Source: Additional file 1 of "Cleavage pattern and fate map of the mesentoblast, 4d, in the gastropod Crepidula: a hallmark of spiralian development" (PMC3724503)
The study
The authors trace the descendants of one early embryonic cell, 4d, in slipper snails by injecting fluorescent dyes. In Crepidula fornicata they also destroy chosen descendants with an infrared laser soon after birth, raise the embryos to larvae and examine what forms.

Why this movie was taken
It belongs to the ablation tests. 4d divides into left and right stem cells (teloblasts); 2mL and 2mR are the second daughter cells budded from the left and right teloblast. Both were removed in this C. fornicata embryo, which was then raised to the veliger (swimming larva) stage. One live larva is shown in a single panel that appears to be ordinary transmitted light, with no fluorescent marker visible. Right lateral view: shell around the opaque visceral mass to the left, more transparent head and velum (ciliated swimming lobes) to the right. Frame interval, exact age and scale are not given.

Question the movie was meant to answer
When both 2mL and 2mR are missing, does the larva have a working heart or not?

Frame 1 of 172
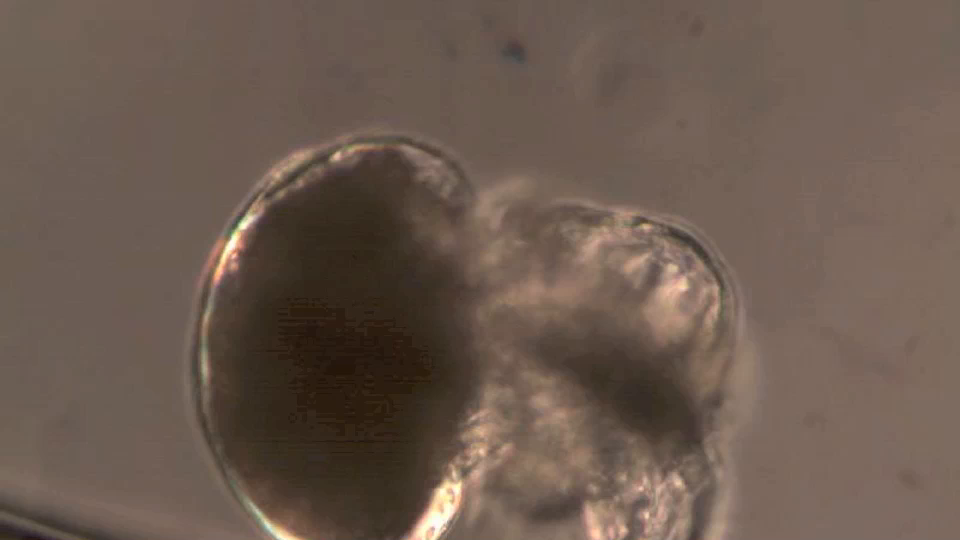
This is a *Crepidula fornicata* veliger, a swimming larva whose shell encloses the visceral mass while the velum and foot extend from the aperture. In normal gastropod veligers, a thin-walled contractile heart lies dorsally, near the mantle edge behind the head. Its muscle squeezes rhythmically and moves fluid through an open body cavity, while velar cilia swim and gather food and retractor muscles pull the head in.

Much of the internal mesoderm comes from 4d through its two teloblasts, which bud off daughters in sequence. Removing both 2mL and 2mR asks whether heart-forming ability rests with this pair or whether remaining 4d descendants can replace it. The readout is physiological: a regular, local contraction, distinct from ciliary beating or whole-head retraction.

The operated embryo has clearly built a larva, with a curved shell around the viscera and an extended head region, so losing the pair did not block overall body formation. The viscera are opaque, probably with remaining yolk, and could hide deeper organs. The paler tissue between shell and head is where a beat should be easiest to detect. I cannot identify a heart chamber there, but one still frame cannot establish whether a heart is present or beating.

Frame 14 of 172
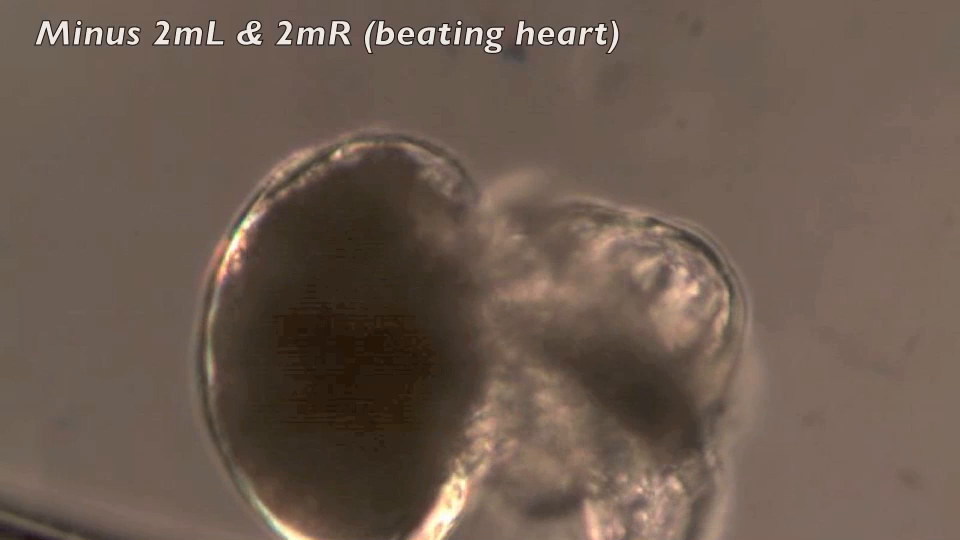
The larva's thin dorsal tissue between the shell lip and head changes shape slightly, possibly part of a heartbeat. A small bright point appears there within the first few frames, persists, then softens as the adjoining dorsal bulge changes outline. The head and velum stay extended and the shell shifts only slightly, so this is not head retraction. Ciliary beating or a slight tilt of the larva could still contribute, and one change cannot establish a rhythm.

The authors' caption now identifies this minus-2mL/2mR larva as having a beating heart. That is their scoring; I cannot yet resolve a chamber filling and emptying. If repeated local contractions confirm it, the 2m pair is not indispensable for functional heart muscle. Probably the remaining 4d descendants, or another source of mesoderm, supply contractile cells, either as part of their normal fate or by compensating for the loss. A beat alone would not distinguish these possibilities.

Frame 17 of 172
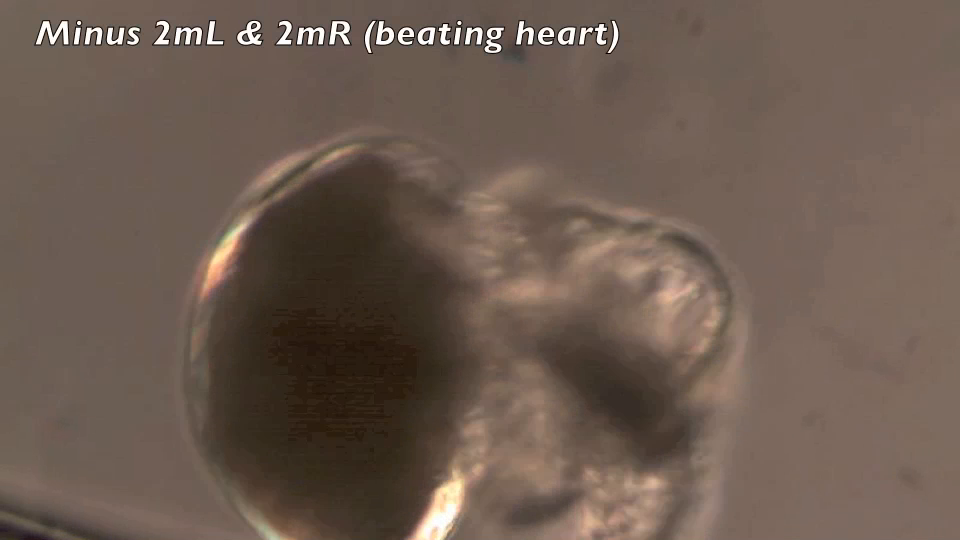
The larva lurches as a whole here, toward its shell side, so this interval adds no clear evidence for a heartbeat. Only one new view of the animal appears, because the frames before it repeat the previous one. In that view shell and head are smeared along the body axis while the line beside the animal stays put. Smearing along the direction of travel points to a fast movement caught in mid-course, more than to a slow roll into another depth.

The likely driver is a twitch of larval muscle or ciliary thrust from the velum in a loosely held animal. The head stays extended, so this is not full retraction.

Short bright streaks now cross the dorsal tissue beside the shell lip, where the outline was smooth before. They could be a structure newly risen into the notch or tissue dragged into view by the lurch. A convincing beat must recur there while shell and head remain still.

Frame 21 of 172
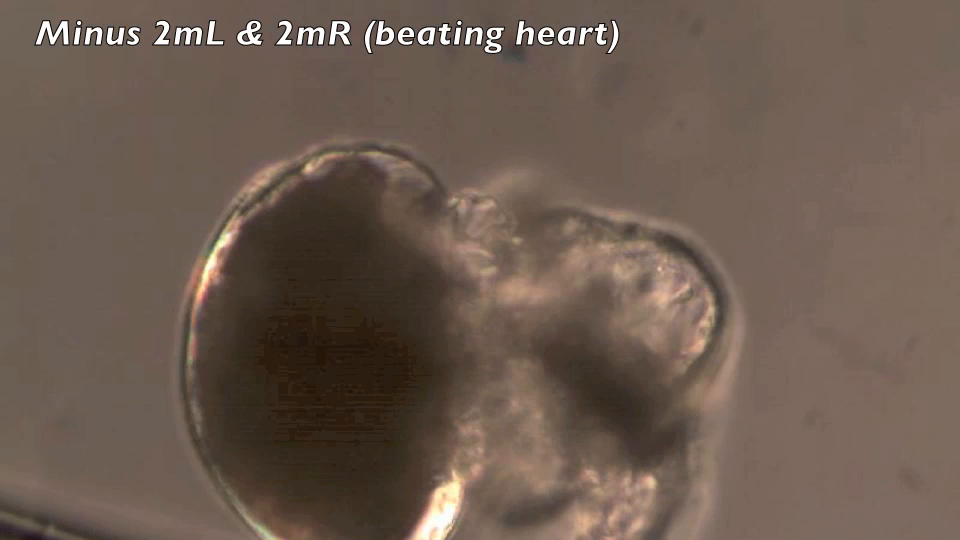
The larva's dorsal body wall, in the notch between shell lip and head, now shows a small, rounded, clear bulge with a thin outline. This is the best candidate so far for the larval heart, because in gastropod veligers that chamber lies dorsally behind the velum, where its thin muscular wall bulges as it fills. The animal has come to rest after its lurch, farther back toward its shell side, and shell and head are crisp again.

The shell lip and the debris outside the animal are no sharper than before the lurch, yet the notch has gained far more detail. A change of microscope focus is therefore a poor explanation. The bulge may have filled during the lurch, or the lurch may have rolled it into view; one appearance cannot separate these.

With the bulge now in view, the test is whether its wall moves in and out while the shell stays put.

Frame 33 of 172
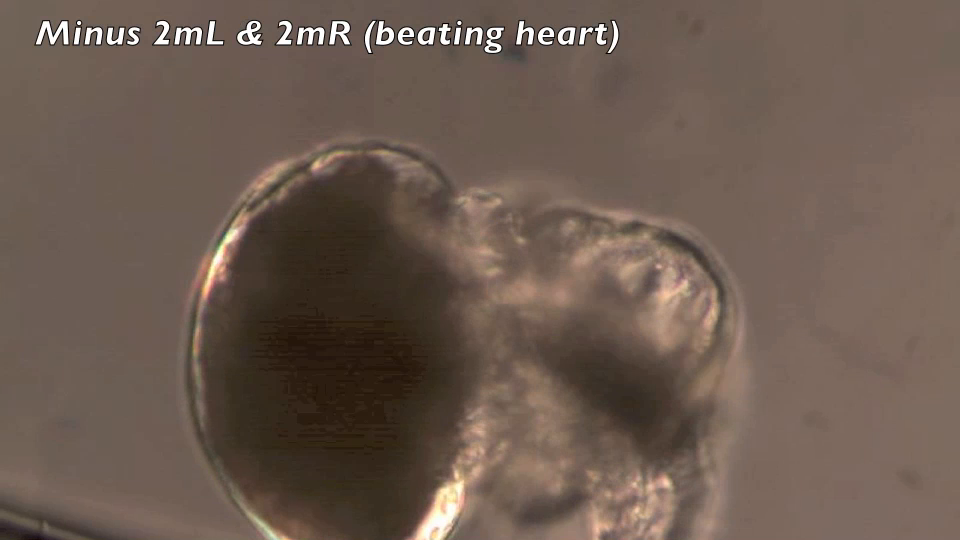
The larva's dorsal bulge, the candidate heart, stays in the notch throughout this interval and only begins to change shape. Its sharp dorsal cap beside the shell lip persists, while the thin loop of wall on its headward side gradually narrows and draws in. The blurred dome of tissue just headward of it also sinks, so the dorsal outline there is lower.

A thin-walled chamber whose muscle was starting to shorten could do this. It does not pass the test for a beat, because the bulge has not emptied or disappeared and the shell did not stay put. The shell drifts slightly toward the head while the head's leading edge barely moves, so a slow turn of the body back from the lurch, or a small pull by larval muscle, could also reshape the outline.

The change is greatest at the bulge, which keeps a contraction plausible. If the whole bulge vanishes and returns without matching shell movement, a heart becomes the better explanation.

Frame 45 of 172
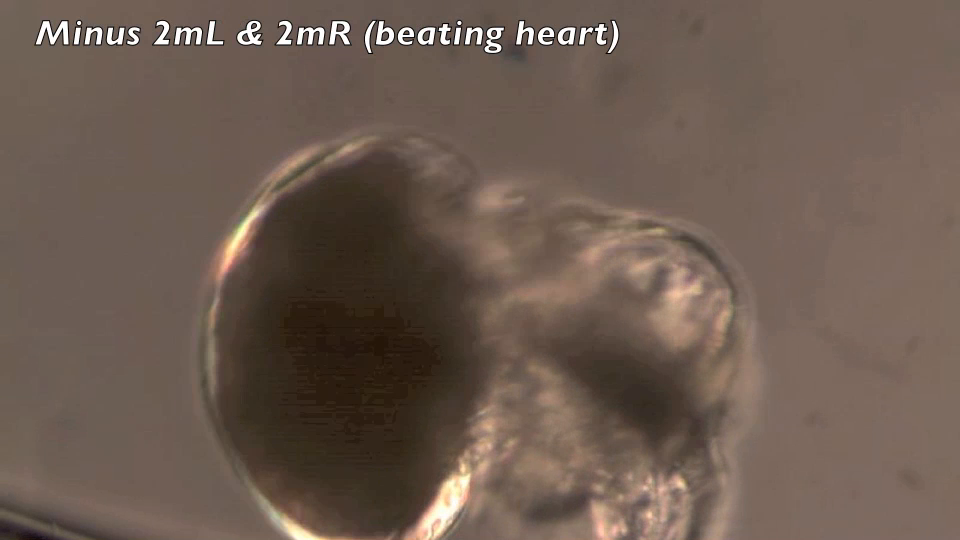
The larva lurches again at the end of this interval, this time headward, so the candidate heart still does not pass the test for a beat. Before that, the bulge remains in the dorsal notch: its bright cap beside the shell lip and the thin wall on its headward side stay visible while the shell creeps slowly toward the head. Shell and head then shift together in the same direction and both smear along the body axis, while the line beside the animal stays put.

The smear runs along the direction of travel, so it marks a quick movement more than a turn out of the focal plane. Ciliary thrust from the velum or a brief muscle twitch could drive it in a loosely held larva; the head stays extended.

The softened notch tissue in the final view therefore cannot be read as a chamber emptying. Nor has the bulge been lost before the lurch: its wall held for the whole period in which the animal was quiet.

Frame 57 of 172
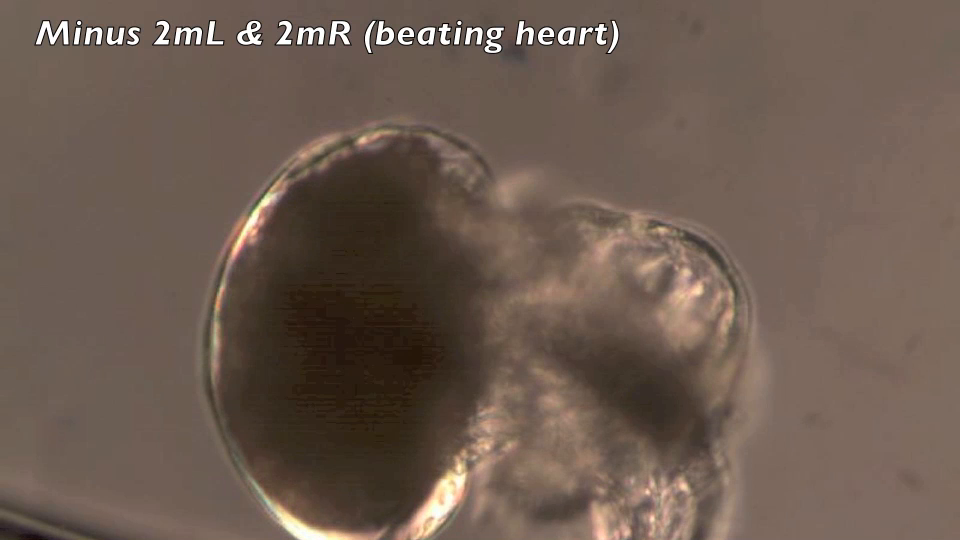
The larva's candidate heart disappears from the dorsal notch while the animal is at rest, the first change here that whole-body movement does not easily explain. The larva finishes its headward lurch and settles in the new position, without rolling back. At that point the bulge is still present, with its bright cap and thin headward wall. It then shrinks to a remnant and is gone, leaving only a smooth, blurred dome just headward of the shell lip, which rises and brightens.

The shell rim and the head's leading edge keep their places through this loss, and the head stays equally sharp. A small muscular chamber squeezing itself empty would do this locally, and is now favoured over a roll. The dome is a separate, out-of-focus outline; it may be tissue pushed up as the chamber shrinks, or a neighbouring structure at another depth.

This is one loss, not a rhythm. The thin-walled bulge must return in the same place while the shell stays steady.

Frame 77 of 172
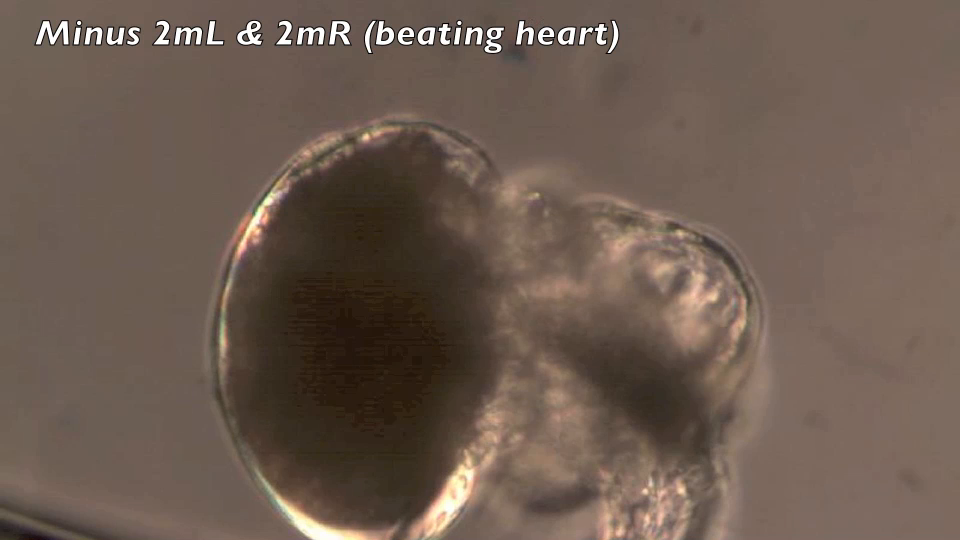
The larva's thin-walled bulge returns to the dorsal notch, completing a first cycle of the candidate heart: present, gone, and present again. The blurred dome alone fills the notch at first. Then a small granular sac with a bright cap and a bright point on its headward wall emerges beneath it, beside the shell lip, and stays. It comes back about 50 frames after its first clear appearance.

The shell lip sharpens only a little and the debris outside the animal does not sharpen, so a change of focus does not account for a sac appearing at this one place. The simplest reading is a chamber that refills after emptying.

The larva is not motionless. Shell and head drift headward, and the head advances about two to three times as far, so it extends slightly from the shell, perhaps as larval muscle relaxes or body fluid moves forward. That stretch could help draw the notch tissue into view. The cycle supports the authors' score, but a second one is needed to call it rhythmic.

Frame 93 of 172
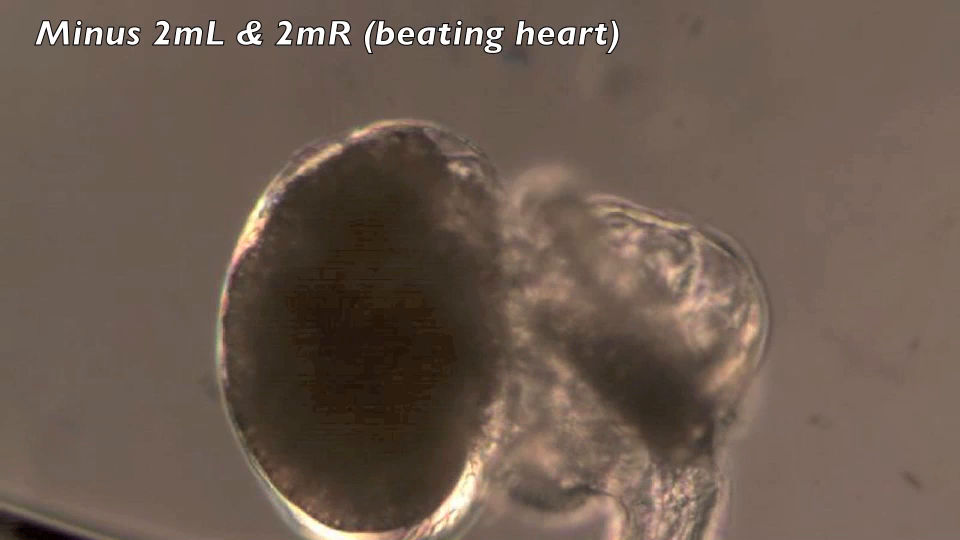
The larva's candidate heart stays full through most of this interval and is gone by its end. The granular sac, with its bright cap and headward wall, persists in the dorsal notch, then gives way in one step to a taller, smooth, blurred dome, as it did when it was lost before.

This loss cannot be credited to contraction by itself, because the microscope was refocused during the same period. Motionless debris in the water sharpens, along with granules at the edge of the visceral mass, fine strands inside the head and the border of the dark oblique tissue there. A change of focus, more than a roll of the animal, therefore explains the new detail across the body.

Even so, the sac survived the start of the refocusing with little change, and its disappearance repeats the earlier sequence about 40 frames after the previous loss. That timing fits a second emptying of the same chamber. The head does not retract, so a strong pull by the retractor muscle is unlikely.

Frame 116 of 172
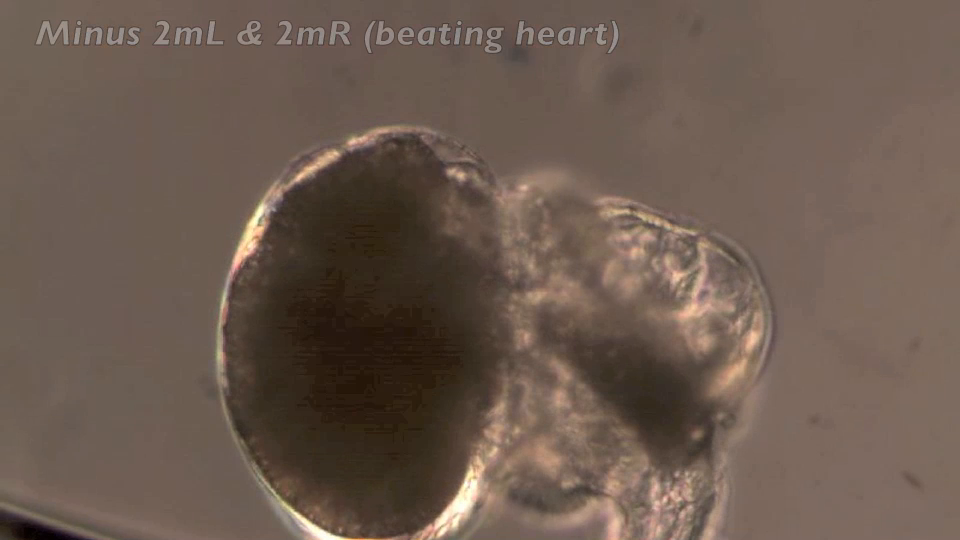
The larva's dorsal notch now gives the strongest evidence so far for a beating heart. The sac is absent at the start: under the smooth dome, a compact bright clump of tissue brightens and then dims. The clump fades as the thin-walled sac returns beside the shell lip, with its bright cap and a darker interior, and it stays to the end. The return comes about 40 frames after the previous one.

The shell rim and the head's front edge keep their places through this switch, and the focus holds, so rolling or refocusing explains it poorly. The simplest reading is a small muscular chamber. The clump is probably its wall squeezed together, and the sac the same wall stretched around fluid as it refills. The opposite assignment is possible, because fluid cannot be seen moving.

Local body-wall twitches remain an alternative, but they would have to recur at the same place and in the same order. This fits the authors' score: some contractile heart tissue probably formed without 2mL and 2mR. Its muscle would normally come from 4d [PMC4673862].

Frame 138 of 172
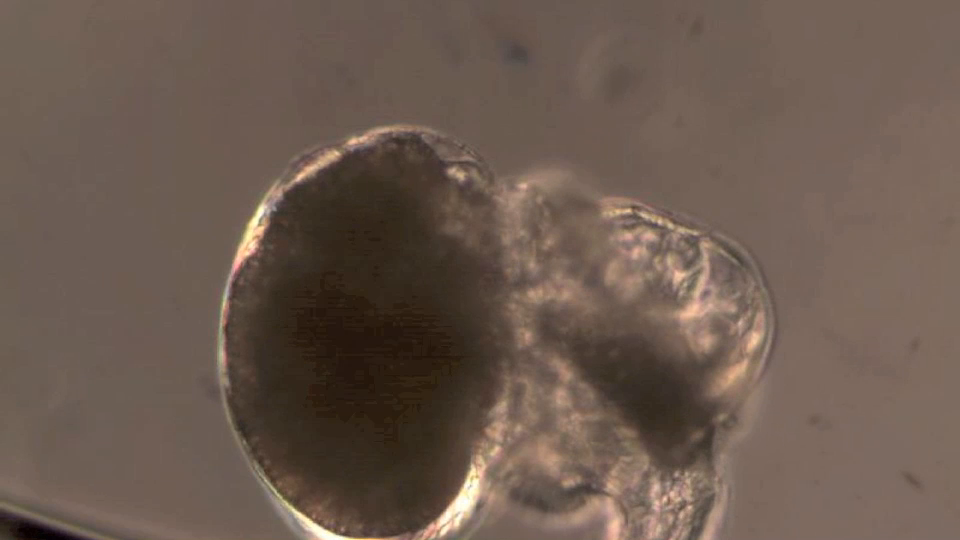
The larva's candidate heart holds its sac form through the whole interval, with no beat. The thin-walled sac beside the shell lip, with its bright cap and darker interior, hardly changes, and the faint blurred dome headward of it dips and recovers only slightly. The shell rim and head margin keep their positions and sharpness, and the head neither retracts nor extends.

A quiet stretch like this is useful, because it shows how little the notch changes when the animal is still and the focus constant. The earlier losses and returns of the sac were far larger than this background. If the sac is the filled state, the chamber spends longer relaxed than contracted, as a heart with a long filling phase would.

The body wall shows no twitches meanwhile, which modestly favours a chamber with its own cycle over irregular muscle movement. No new cycle is completed, so this neither adds a beat nor counts against the authors' score.

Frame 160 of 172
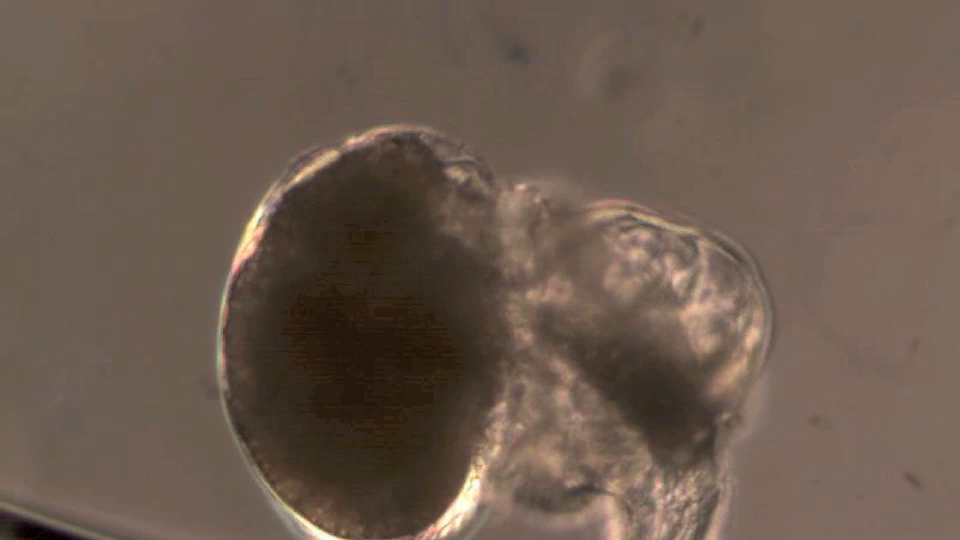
The larva's candidate heart goes through another full cycle, and its first half is the cleanest seen. Early in the interval the thin-walled sac fades and is gone, leaving a smooth dome over a compact clump of tissue that brightens, while the shell rim and head edge stay in place and the focus holds. The clump then dims, and the sac reappears beside the shell lip in its old form, about 50 frames after its previous return.

The sequence repeats the earlier one step for step, and the notch looks almost the same in the two sac-less phases, although the head has drifted between them. A roll or refocus would not restore one small region so faithfully. A muscular chamber that squeezes into a clump and then refills is the better reading.

The return is less clean than the loss: the head's dorsal margin and inner strands blur, and its front edge draws slightly toward the shell. Recurrence in the same order supports the authors' score. The frames give no real rate, and nothing here shows that the heart's structure or rhythm is normal without 2mL and 2mR.

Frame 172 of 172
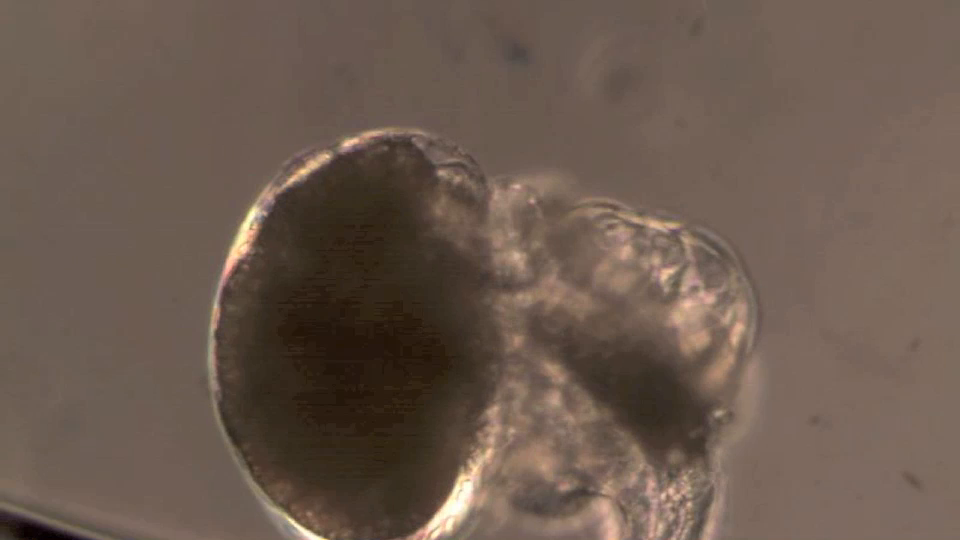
The larva ends the movie with its candidate heart in the sac form and no further beat, while the whole animal drifts backward, toward its shell side, in a few small steps. The head's front edge moves back nearly twice as far as the shell, and its dorsal margin buckles into a shallow dip while the strands inside crowd slightly. A weak pull by larval muscle could do this, though a slight roll could add to it. The head stays extended, so this is not full retraction.

The sac keeps its bright cap and headward wall despite this movement, with only a faint blurred rise headward of it. Body drift alone therefore does not make the sac vanish, which strengthens the earlier losses as real changes. A pale, rounded area beneath the notch becomes more distinct, possibly a fluid space, but it cannot be separated from the movement.

Overall, a thin-walled structure in the notch has disappeared and returned three times, in two of the losses with shell and focus steady. This favours a beating heart, as the authors scored. Contractile heart tissue therefore probably does not strictly require 2mL and 2mR; its source, rate and normality remain unresolved.

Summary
In a veliger, a thin-walled heart lies dorsally behind the head and squeezes fluid through an open body cavity. Cilia move the animal, and retractor muscles can withdraw the head. This larva grew from an embryo lacking 2mL and 2mR, yet it had a curved shell, an opaque, probably yolky visceral mass and an extended head.

A new view appears only about every fourth frame, and the real interval is unknown, so times are frame numbers. A small thin-walled sac in the dorsal notch alternated between two states. It was absent at first, present from about frame 21 to 49, gone by 53–65, back at 69–89, gone at 93–104, back at 108–140, gone at 144–156, and present again from 160 to the end. The animal lurched around frames 17–21 and 45–49, and the microscope was refocused around 85–97, so the first appearance and the loss at 93 are confounded. The loss at 53, the return at 108 and the loss at 144 happened while the shell was nearly still and the focus steady. At the end the head drew slightly toward the shell without full retraction.

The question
Probably yes, in the sense of a contractile heart. The sac vanished and returned at one place three times, with returns at about frames 69, 108 and 160, roughly 40–50 frames apart. In the two later sac-less phases the same compact bright clump appeared beneath it. Those phases looked nearly identical in the notch although the head had drifted between them, which rolling or refocusing would hardly produce. The caption's "beating heart" is the authors' score, and this fairly regular cycle agrees with it.

I cannot see fluid moving, so which state is filled is an inference, and beats per minute cannot be given without the frame interval. If the views were sampled slowly, the true beat could be faster than the cycle seen. Heart muscle in this species normally comes from 4d [PMC4673862]. Neither 2m cell then seems strictly required, but one larva shows neither the replacement source, if any, nor normal structure and output.

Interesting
1. The sac stays visible for about six to nine successive views but is absent for only about four. If the sac is the filled chamber and the bright clump its squeezed wall, the heart relaxes for longer than it contracts. I am fairly unsure of this assignment. High-speed imaging at fixed focus, compared with intact siblings, would test it and show whether loss of 2m slows the beat.

2. A blurred dome just headward of the sac is present in most views, and is somewhat higher in the later sac-less phases. It could be a second heart compartment, tissue displaced by the beat, or a neighbour such as a protruding absorptive cell (external kidney), which also comes from 4d [PMC4673862]. Confidence is low; optical sections with muscle staining would separate these.

3. Fine strands cross the clear head, sharp at frame 116 and crowded at 172 as its front edge draws back. They could be muscle or mesenchyme that changes head volume and moves body fluid, so head and heart might influence each other. However, the sac vanished at 144 while the head barely moved, so the head need not drive the cycle. Actin staining and tracking of head width against the sac would test this.

